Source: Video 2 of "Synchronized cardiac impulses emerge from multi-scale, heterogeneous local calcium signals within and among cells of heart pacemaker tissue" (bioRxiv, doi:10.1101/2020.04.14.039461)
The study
The authors dissect the intact sinoatrial node, the heart's pacemaker tissue, with surrounding atria from one-to-three-month-old C57BL mice, pin it flat with the endocardial side up, superfuse it at about 36 °C, and image calcium within and among its cells.

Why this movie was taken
It is a higher-magnification view of part of the central node, after a low-magnification panorama of the whole node. The tissue is loaded with the calcium indicator Fluo-4 AM (greyscale, brighter when intracellular calcium rises) and filmed with an sCMOS camera on an upright fluorescence microscope, apparently through a 10x water-immersion objective. No drug treatment is stated for this movie; some preparations in the study received cytochalasin B to reduce contraction, so tissue movement may or may not be present. Single panel; the imaged area is about 900 µm long. Related stills are 6 ms apart, but the movie's frame interval is not stated; the mark at top left is not readable. Many frames are duplicates.

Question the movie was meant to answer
How does calcium behave over time in individual cells across this field, and how do the cells compare with one another?

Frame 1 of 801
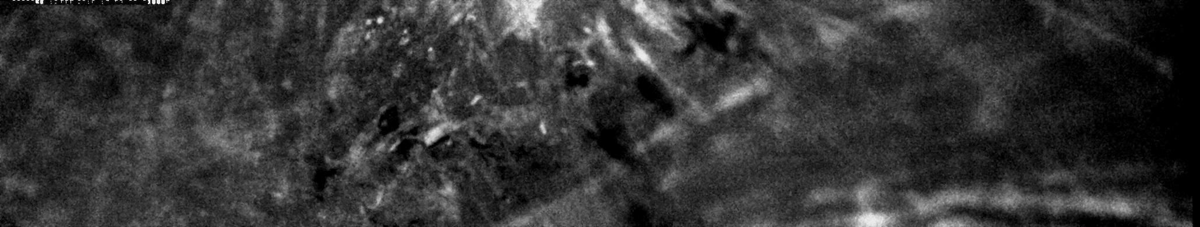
The tissue is the central sinoatrial node, a meshwork of small pacemaker myocytes among fibroblasts, nerve, vessels and collagen. In isolated pacemaker cells, the sarcoplasmic reticulum releases calcium locally through ryanodine receptors late in diastole. The sodium-calcium exchanger extrudes it, producing inward current that, together with HCN and calcium-channel currents, brings the membrane to threshold. L-type channels then trigger a cell-wide calcium transient, which SERCA and the exchanger clear before the next beat. Gap junctions are sparse in the central node, so how tightly neighbours share one rhythm is an open question. Fluo-4 can test it here by showing whether cells fire together, at different rates or amplitudes, or only with local releases.

At this instant most of the node looks dim and even, consistent with calcium near its diastolic level, though one frame cannot fix the phase of the cycle. A few elongated, fibre-like profiles are brighter, including a long strand along one margin. They may be cells caught in a transient, but heavier dye loading or thicker tissue would look the same. The faint branched patch in the close-up is equally ambiguous: it could be a weakly active or deeper, defocused cell. The dark gaps probably mark unloaded cells or matrix. Only change over time will separate firing from resting fluorescence.

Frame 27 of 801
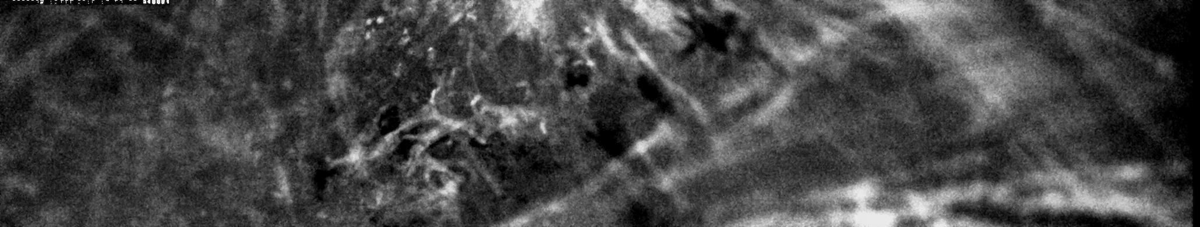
Much of this part of the node goes through a shared calcium transient, but its cells do not all take part equally or for equally long. Long fibre bundles and the close-up patch begin brightening by frame 10, peak near frames 17 to 23 and are fading by frame 27. This resolves the earlier doubt: the patch is active tissue, although defocus blurs its cell borders. The rise-and-decay probably reflects L-type calcium entry triggering ryanodine-receptor release, then clearance by SERCA and the exchanger.

The branched meshwork near the dark gaps reaches half of its rise only two to four frames after the patch but is still bright as the patch declines, so slower clearance or longer action potentials explain it better than late activation. On the far side of the meshwork, a rod-shaped cell fires with the bundles and faint crossing strands follow a few frames later. The tissue around them stays nearly steady and may be silent, poorly loaded or not myocytes. One short bright profile inside the meshwork dims slightly before the beat and then rises with it, probably the tail of an earlier transient.

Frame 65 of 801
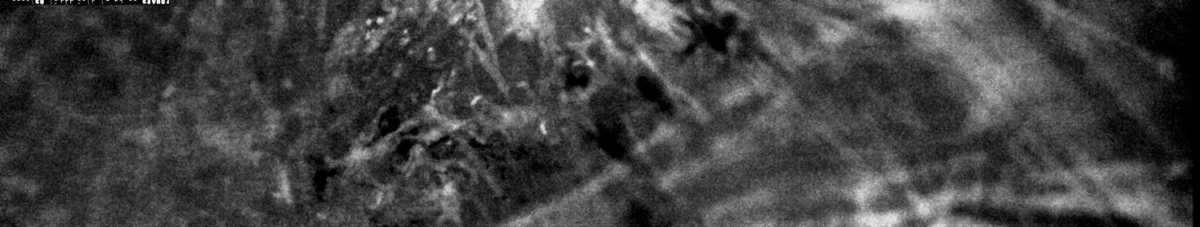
The node completes its relaxation phase and then fires again. From frames 27 to 59, calcium falls steadily in the fibre bundles and the close-up patch, probably as SERCA refills the sarcoplasmic reticulum and the sodium-calcium exchanger extrudes the rest. By frame 65 both are about halfway up a new rise, after a decay of more than thirty frames. That asymmetry fits triggered release followed by slower clearance. Bundle onsets fall 54 frames apart, but the unknown frame interval prevents converting this to a rate.

A pair of slender converging fibres beside the bright clump, silent during the first beat, now lights up and reaches half of its rise a frame or two before the patch. It may be an early participant, or a group with its own timing. The rod-shaped cell on the far side rises together with the bundles. The branched meshwork stays bright through about frame 40, fades, and lags the new upstroke slightly. No local diastolic release is resolvable in the dim, defocused patch before it fires. The bright clumps that barely change probably reflect heavy dye loading.

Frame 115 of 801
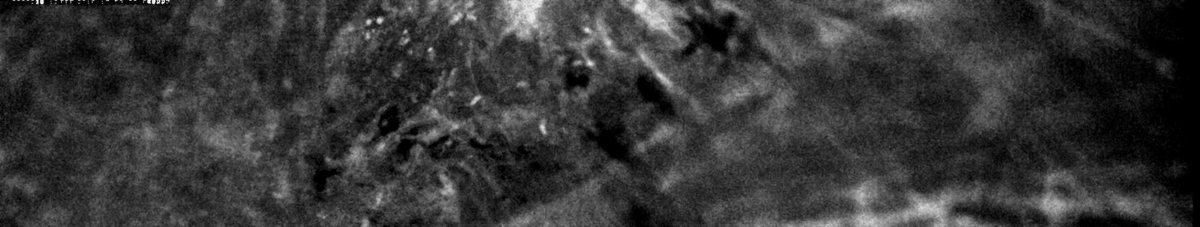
The node completes a second full calcium transient and begins a third. The close-up patch peaks near frame 73, declines to a low near 111 and is rising at 115, supporting a steady, shared rhythm with fast release and slower clearance.

The slender pair beside the bright clump takes part in this beat although it was silent in the first: it peaks near 73 and is gone by about 95. A spindle-shaped cell among the bright dots, roughly 75 µm away, fires with it, so the two are probably coupled. The fibre strands also change size between beats. One part of the oblique strand and an inner strand of the marginal bundle brighten two to three times as much as in the first beat, while an adjoining oblique strand brightens only half as much. These may be cells that respond fully to only some beats, or calcium release that varies from beat to beat.

Duration differs too. The oblique strand stays bright past 90, when the patch is dim, and a slender fibre beside a dark gap remains raised past 107. Tissue landmarks move by less than half a micrometre, so contraction explains little of this.

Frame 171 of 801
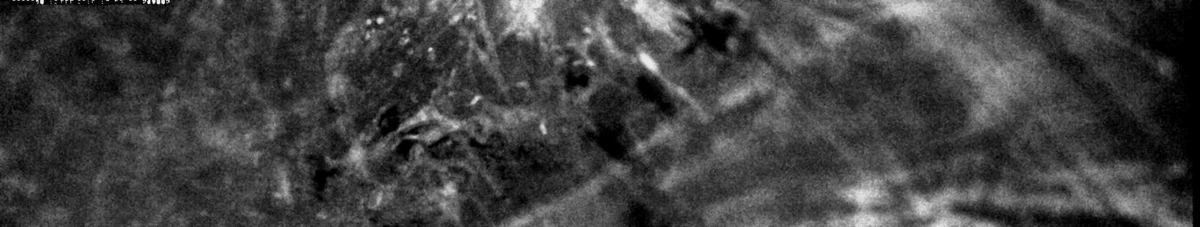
The node completes its third calcium transient and starts a fourth. The fibre bundles and close-up patch are bright by frame 124, decay to a low near 162 and rise again by 171, so onsets stay 52 to 54 frames apart. Such regularity suggests one pacemaking source, or mutually entrained cells, drives this region. Strand size now returns to that of the first beat: the strands enlarged in the second beat are small again and the adjoining oblique strand is large again, which hints at alternation between beats.

Other cells fire out of step. The slender pair beside the bright clump is barely visible at 124 to 143, then fires near 150 as the bundles relax, about 88 frames after its previous firing. The spindle cell among the bright dots fires with it, but more weakly than before. A dim cell beside the meshwork's far-side end brightens near 155 as well. These firings fit a slower independent rhythm or intermittent capture; contraction is unlikely, because the tissue hardly moves.

The fibre beside the dark gap brightens along its length at 124 to 134, then one segment keeps brightening through 171. That slow rise is unlike a beat-triggered transient and suggests a separate cell overlapping it.

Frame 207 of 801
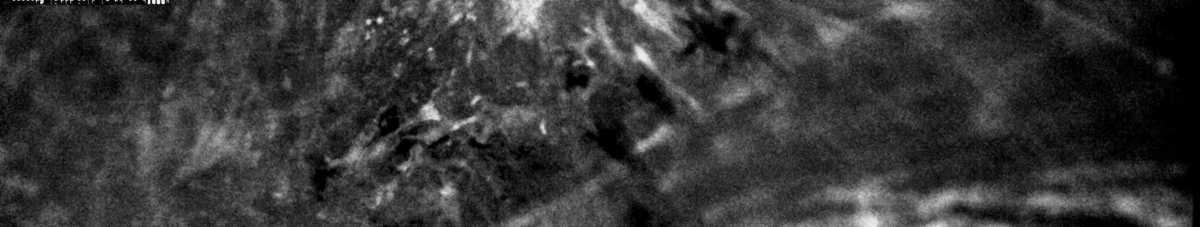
The node fires its fourth shared transient and relaxes, while a group of cells in the far-side tissue fires well out of phase. The fibre bundles and close-up patch peak near frames 177 to 183 and are nearly back to diastolic level by 207, again with fast release and slower clearance. A fan of converging slender cells, silent through the first three beats, appears at 189, is brightest near 195 to 201 and is fading by 207. A Y-shaped cell beside it fires at the same moment. Their onset lags the bundles by 16 frames, nearly a third of the cycle, yet their transient lasts about as long as the patch's, so they look like whole-cell firings.

Distance alone explains this delay poorly, because the rod-shaped cell and crossing strands on the same side brighten with or just after the bundles. Slow or intermittent conduction through weak coupling, or an independent rhythm, is more likely. Contraction cannot explain it, since earlier beats did not reveal the fan.

A compact meshwork cell also brightens around 183 and outlasts the bundles. The segment beside the dark gap peaks near 180 and is only now fading, a rise and fall far slower than the shared transient, which argues against heavy loading. The strands enlarged in the second beat are large again, supporting alternation.

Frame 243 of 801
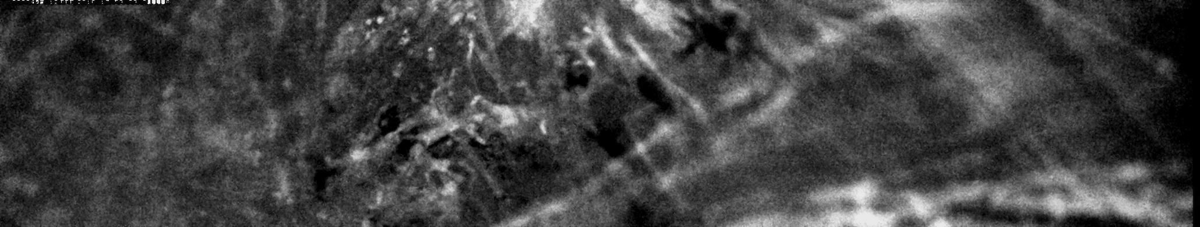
The node fires its fifth shared transient on schedule. The fibre bundles and close-up patch reach their low at 219, are well up by 225, peak around 231 to 237 and are falling by 243, so the interval is again 54 frames. The rod-shaped cell and crossing strands on the far side join this beat, so it spans most of the field. A meshwork cell at the end nearest the dark gaps gives a much larger and longer signal than in earlier beats and is still bright at 243 as the patch declines.

The slender pair beside the bright clump rises at 243, once more during shared relaxation, about 92 frames after its previous firing, and the spindle cell among the bright dots fires with it. Two similar intervals, both longer than one shared cycle, suggest that this group keeps a rhythm of its own. The fan and the Y-shaped cell, which fired in the last cycle, stay silent, so they respond to only some beats.

Beside the dark gap, the slow bright segment fades as the longer fibre lights up with the beat. An out-of-phase cell overlapping that fibre explains this better than loading.

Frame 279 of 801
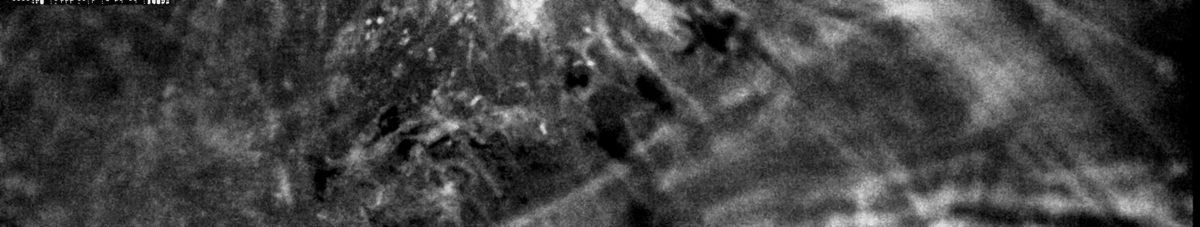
The node finishes relaxing from its fifth shared transient and begins a sixth. Calcium in the close-up patch falls through 273, then jumps by 279, keeping the interval at 54 frames. The rod-shaped cell again brightens with this onset, so it stays locked to the shared beat. Slender fibres crossing near the marginal bundle also stand out at 279, rising together with the patch.

The slender pair beside the bright clump and the spindle cell among the bright dots are clear at 249 to 255 and fading by 267, while the patch is relaxing. They lagged this shared onset by 18 frames, whereas their previous firing came 34 frames after its beat. Their own interval barely changed, at roughly 90 frames, so the shifting lag fits a separate rhythm about 1.7 shared cycles long better than a conduction delay. The fan and Y-shaped cell remain silent.

The large signal in the meshwork cell nearest the dark gaps lasts well past 255, then fades without having re-brightened at 279. Such a long transient at one beat only suggests that its calcium handling, or its input, differs from that of the bundles.

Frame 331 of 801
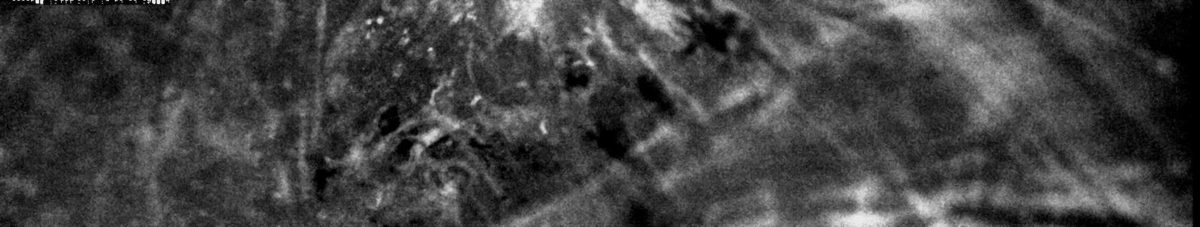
The node completes its sixth shared transient and starts a seventh. Calcium in the close-up patch peaks near frame 288, decays to a low by 322 and jumps again by 331, so the interval stays close to 52 frames with the same fast release and slow clearance. The rod-shaped cell and crossing strands on the far side again share the beat.

Decay is the less uniform phase. Compact meshwork cells brighten by 288 with the patch but stay bright through about 314, so slower calcium reuptake or longer action potentials is the better explanation for them. The oblique strand also keeps its segment nearest the dark gaps bright after the rest fades, probably because it contains more than one cell. Near 303, as the bundles relax, the dim cell beside the meshwork's far-side end fires again, about 147 frames after its previous firing, so it has yet another pace.

On the far side, the Y-shaped cell emerges just before the shared upstroke and is clear at 331, about 140 frames after it fired with the fan. This time the fan stays silent, so the two are not tightly coupled. Two parallel strands bordering the meshwork, quiet until now, are also starting to brighten.

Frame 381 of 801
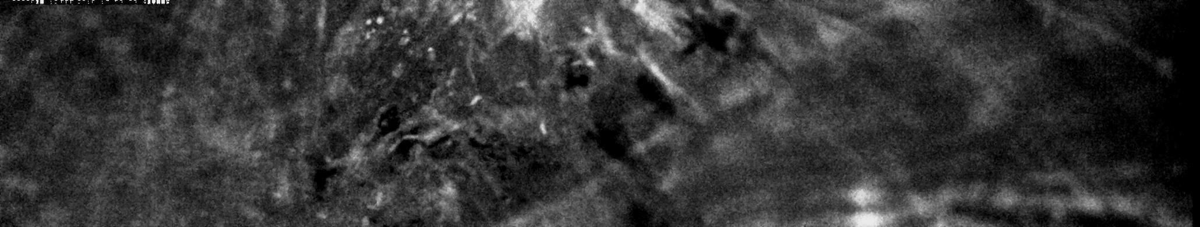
The node completes its seventh shared transient and starts an eighth. Calcium in the close-up patch peaks near frame 337, falls more slowly to a low by about 373 and rises slightly at 381, consistent with the 52-to-54-frame rhythm.

Two parallel strands bordering the meshwork fire for the first time. They are faint at 331, very bright at 339 to 348 and mostly faded by 364, a transient as brief as the shared one but absent from all six earlier beats. They are therefore cells able to fire fully, yet usually not captured. The slender pair beside the bright clump fires as well, near 337, about 94 frames after its last firing. It now almost coincides with the shared beat, because its longer cycle has drifted into step, rather than because it has been captured. The spindle cell among the bright dots fires with it but weakly, as at alternate firings before. The Y-shaped cell is also active.

The rod-shaped cell rises and peaks with the patch, so it stays locked to the beat. The fibre beside the dark gap stays bright through 373, again outlasting the shared decay, so calcium handling or firing phase differs even between close neighbours.

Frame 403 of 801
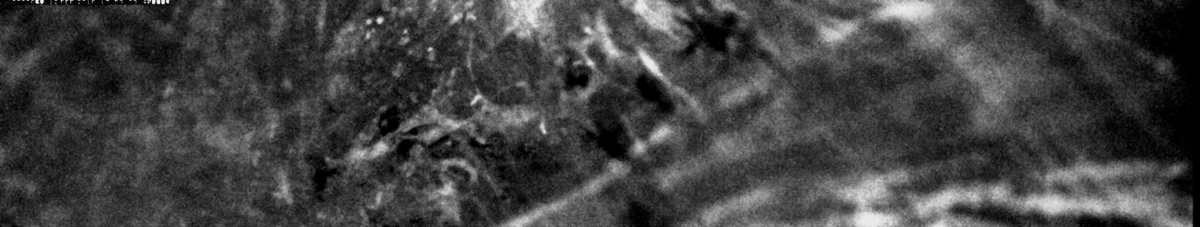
The node fires its eighth shared transient, confirming that the slight rise at 381 was its onset, 54 frames after the last. Calcium in the close-up patch climbs steeply by 385, peaks around 388 to 392 and is well down by 403, the same fast triggered release and slower clearance. The rod-shaped cell and crossing strands on the far side again join this beat.

Neighbouring cells differ most in how much and how long calcium rises. Within the marginal bundle and the oblique strand, the parts that were large at the second, fourth and sixth beats are large again, and adjoining parts are small. Eight beats of this make regular alternation likely, either because some cells fire fully on every second beat or because their calcium release alternates. A curved meshwork cell emerges around 388 and is still distinct at 403, its strongest signal so far.

The slender pair, the fan, the Y-shaped cell and the two parallel strands that fired one beat ago are all silent now. Their silence while the bundles fire normally shows how little the shared beat drives them. Beside the dark gap, the slow segment is bright again.

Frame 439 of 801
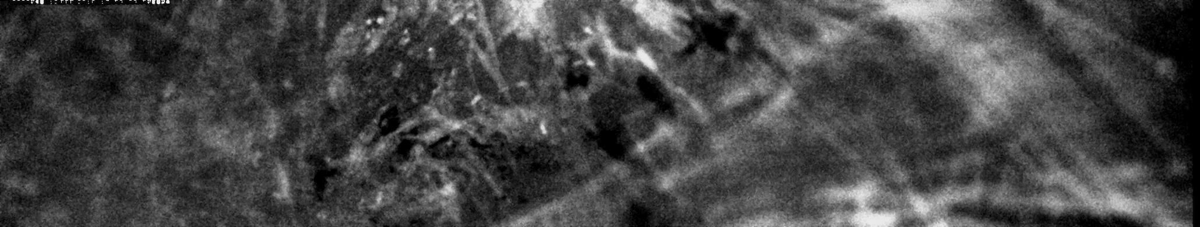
The node relaxes from its eighth shared transient and starts a ninth. Calcium in the close-up patch falls gradually from 403 to a low near 433, then jumps by 439, an interval of about 52 frames. The rod-shaped cell brightens again with this onset.

The slender pair beside the bright clump is silent through 427, begins to appear at 433 while the patch is still near its minimum, and is clear at 439. It fires about 100 frames after its last firing, having passed over the eighth beat, and now rises with or just ahead of the shared upstroke. Successive firings have moved from well after the beat to nearly coincident with it, which fits a slower rhythm sliding past the shared one better than a fixed conduction delay. Its slightly longer interval near coincidence may reflect weak interaction, but that is a guess.

The segment beside the dark gap stays high from about 400 through 439, rising and falling over tens of frames regardless of the beat. Its previous episode peaked about 240 frames earlier, so it may be a slow calcium oscillator, perhaps not a myocyte. The curved meshwork cell stays distinct until about 415, again outlasting the patch.

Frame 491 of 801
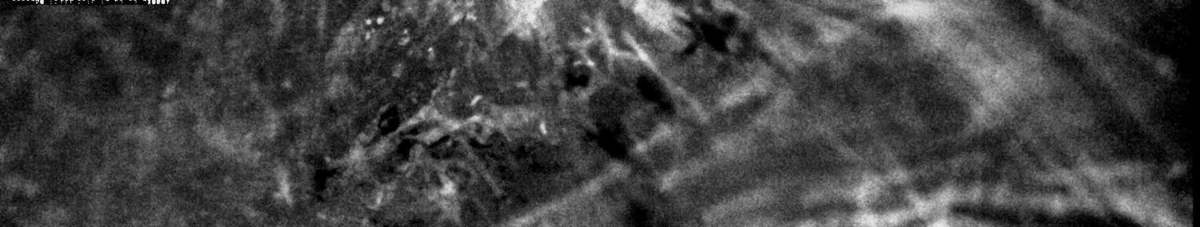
The node completes its ninth shared transient and starts a tenth. Calcium in the close-up patch peaks near frame 448, drops steeply by 456, then declines more slowly to a low near 482 and is high again at 491, an interval of 54 frames. The rod-shaped cell brightens at both onsets, remaining tightly entrained.

The slender pair beside the bright clump stays clear through 448, fades by about 465 and is absent at 491, which is expected if its own cycle lasts nearly two shared ones. On the far side the Y-shaped cell fires about six frames after the shared onset, roughly 115 frames after its previous firing. One arm is clearest near 448 and the other near 456, so activation is staggered between two cells or along one. Coming close to the shared upstroke twice, with beats missed between, suggests capture on only some beats.

The dim cell beside the meshwork's far-side end also fires near 445, keeping an interval of about 142 frames, and a compact meshwork cell stays bright from about 443 to 483. The oblique strand's segment nearest the dark gaps remains bright through about 474. Rhythm and duration thus differ among cells tens of micrometres apart.

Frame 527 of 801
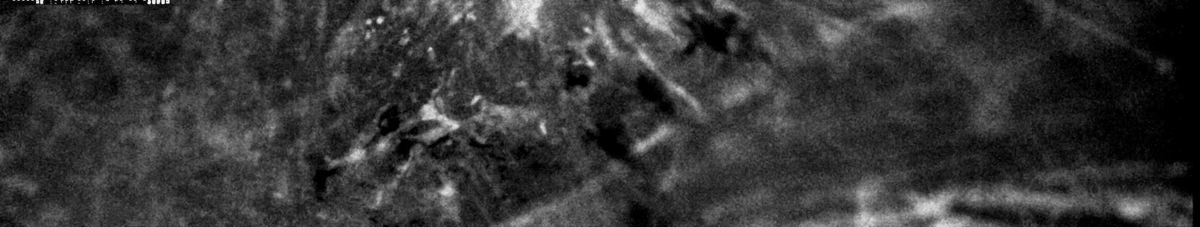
The node completes its tenth shared transient and relaxes almost to diastolic level. Calcium in the close-up patch peaks near frame 497, falls most steeply by 515 and then slowly through 527, as expected when SERCA and the exchanger work against a shrinking calcium load. The rod-shaped cell and the fine fibres crossing the marginal bundle fade by about 509 to 515, whereas the marginal bundle itself stays raised longer. The alternating strands are again in their large phase, as at every even-numbered beat so far.

A compact meshwork cell follows a different course. It is inconspicuous at 491, brightens between 503 and 509, and remains bright at 527, when the patch is dim. The same cell brightened in this slow way near 183. Both its late rise and its long duration differ from the shared transient, so slow clearance alone does not explain it; slow calcium release, or firing delayed by weak coupling, probably contributes. The oblique strand likewise fills in slightly after the patch, and its segment nearest the dark gaps again outlasts the rest. The slender pair, fan and Y-shaped cell show no firing in this interval.

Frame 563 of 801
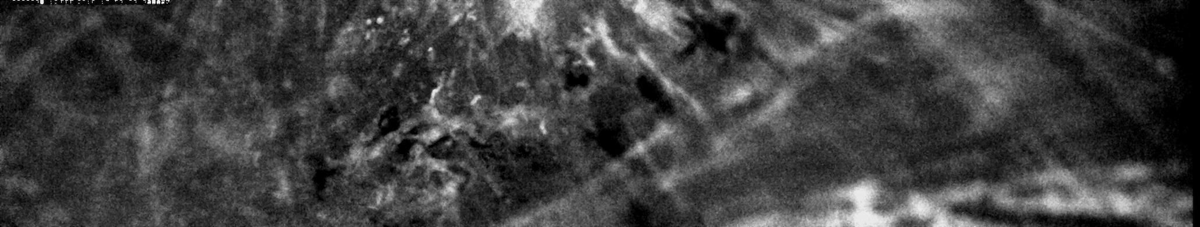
The node fires its eleventh shared transient while the slender pair beside the bright clump fires ahead of it. Calcium in the close-up patch stays low through 539, jumps by 545, peaks near 551 and is well down by 563, about 52 frames after the last onset. The rod-shaped cell rises with it and the far-side crossing strands a few frames later.

The slender pair emerges at 533, is distinct by 539 while the patch is still diastolic, and fades by about 557. It fired about 98 frames earlier, so it has kept its own interval while its phase slid from after the beat to eight frames before it. Firing before the upstroke also rules out contraction from that beat bringing it into focus. The Y-shaped cell behaves differently: it fires near 547, just after the shared onset and two beats after its last firing, as expected of a cell captured by every second beat. The fan remains silent.

The compact meshwork cell stays bright through the upstroke, its signal extending into a branch near 557, and then fades, whereas curved neighbours rise with the beat. These adjoining cells therefore differ in timing and duration.

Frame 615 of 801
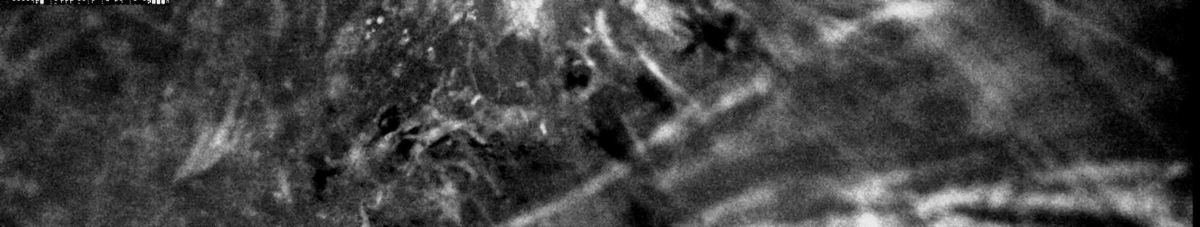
The node completes its eleventh shared transient and fires a twelfth. Calcium in the close-up patch decays slowly to a low at 589, jumps by 598, is brightest at 606 and is falling by 615, so the beat again follows after about 52 frames. The rod-shaped cell and fine crossing fibres rise with it. The oblique strand fills in slightly later and is still bright at 615, as before.

The far-side fan, absent through 606, fires abruptly at about 611. This is its first firing since frame 187, eight beats ago, and its lag behind the shared onset is the same 16 frames. A repeated lag suggests that a beat occasionally reaches the fan through a slow, usually blocked path, although two firings cannot exclude an irregular rhythm of its own. The Y-shaped cell fired with it last time but now barely changes, so the two are not obligatorily coupled.

The dim cell beside the meshwork's far-side end brightens by 589, while the patch is diastolic, and fades by about 606. It again follows its previous firing by about 142 frames, a steady pace of its own that is unrelated to the shared phase.

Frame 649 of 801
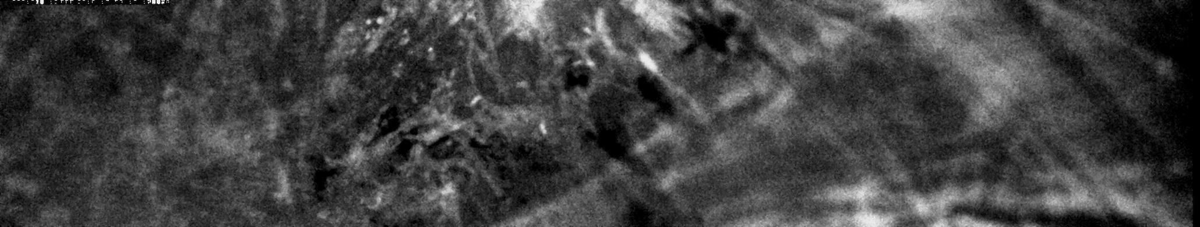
The node relaxes from its twelfth shared transient and starts a thirteenth, while small groups of cells fire during that relaxation at different times. Calcium in the close-up patch falls quickly to 626, then slowly to a low near 643, and jumps by 649, about 54 frames after the last onset. The rod-shaped cell and fine crossing fibres rise with it, whereas the oblique strand is still dim, again joining slightly late.

The fan stays bright through 626 and is nearly gone by 638, so its transient is brief and falls within shared relaxation. As it fades, the slender pair beside the bright clump and the spindle cell among the bright dots emerge at about 626 and stay clear through 643, near the patch's minimum. The pair follows its last firing by about 92 frames, so it keeps its own rhythm, and the spindle fires strongly after a weak response last time. Fan and pair are out of phase with each other as well as with the bundles, which suggests several weakly coupled local rhythms.

The segment beside the dark gap brightens slowly again, after its longer fibre fades and about 240 frames after its previous episode, favouring a separate slow cell.

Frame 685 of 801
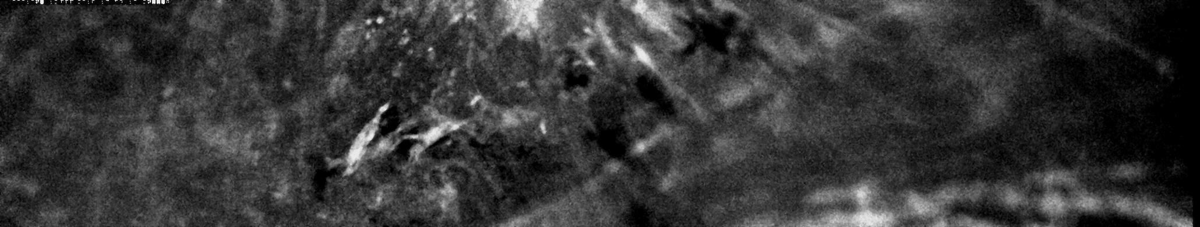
The node fires its thirteenth shared transient and relaxes, while a compact pair of cells at the meshwork's far-side end fires for the first time. Calcium in the close-up patch peaks near 655 to 661, falls steeply by 673 and is close to diastolic level by 685. The rod-shaped cell is already bright at 649 and fades by about 673. The far-side crossing strands are clearest at 655 to 661, and the Y-shaped cell fires just after the shared onset, again two beats after its last firing.

The compact pair is inconspicuous at 655, rises within a few frames around 659 and is very bright from 667 through 685, with a neighbouring meshwork cell also prolonged. In the twelve earlier beats it showed at most a faint response. Its rise lags the shared upstroke by about 10 frames and its signal lasts more than twice as long as the patch's. A rarely captured cell with slow calcium removal would explain this, as would an interstitial cell releasing stored calcium; the mouse node contains interstitial cells as well as myocytes (PMC10150214). Movement is an unlikely cause, since tissue landmarks shift by less than half a micrometre per beat. The marginal bundle appears to change shape because its strands relax at different rates.

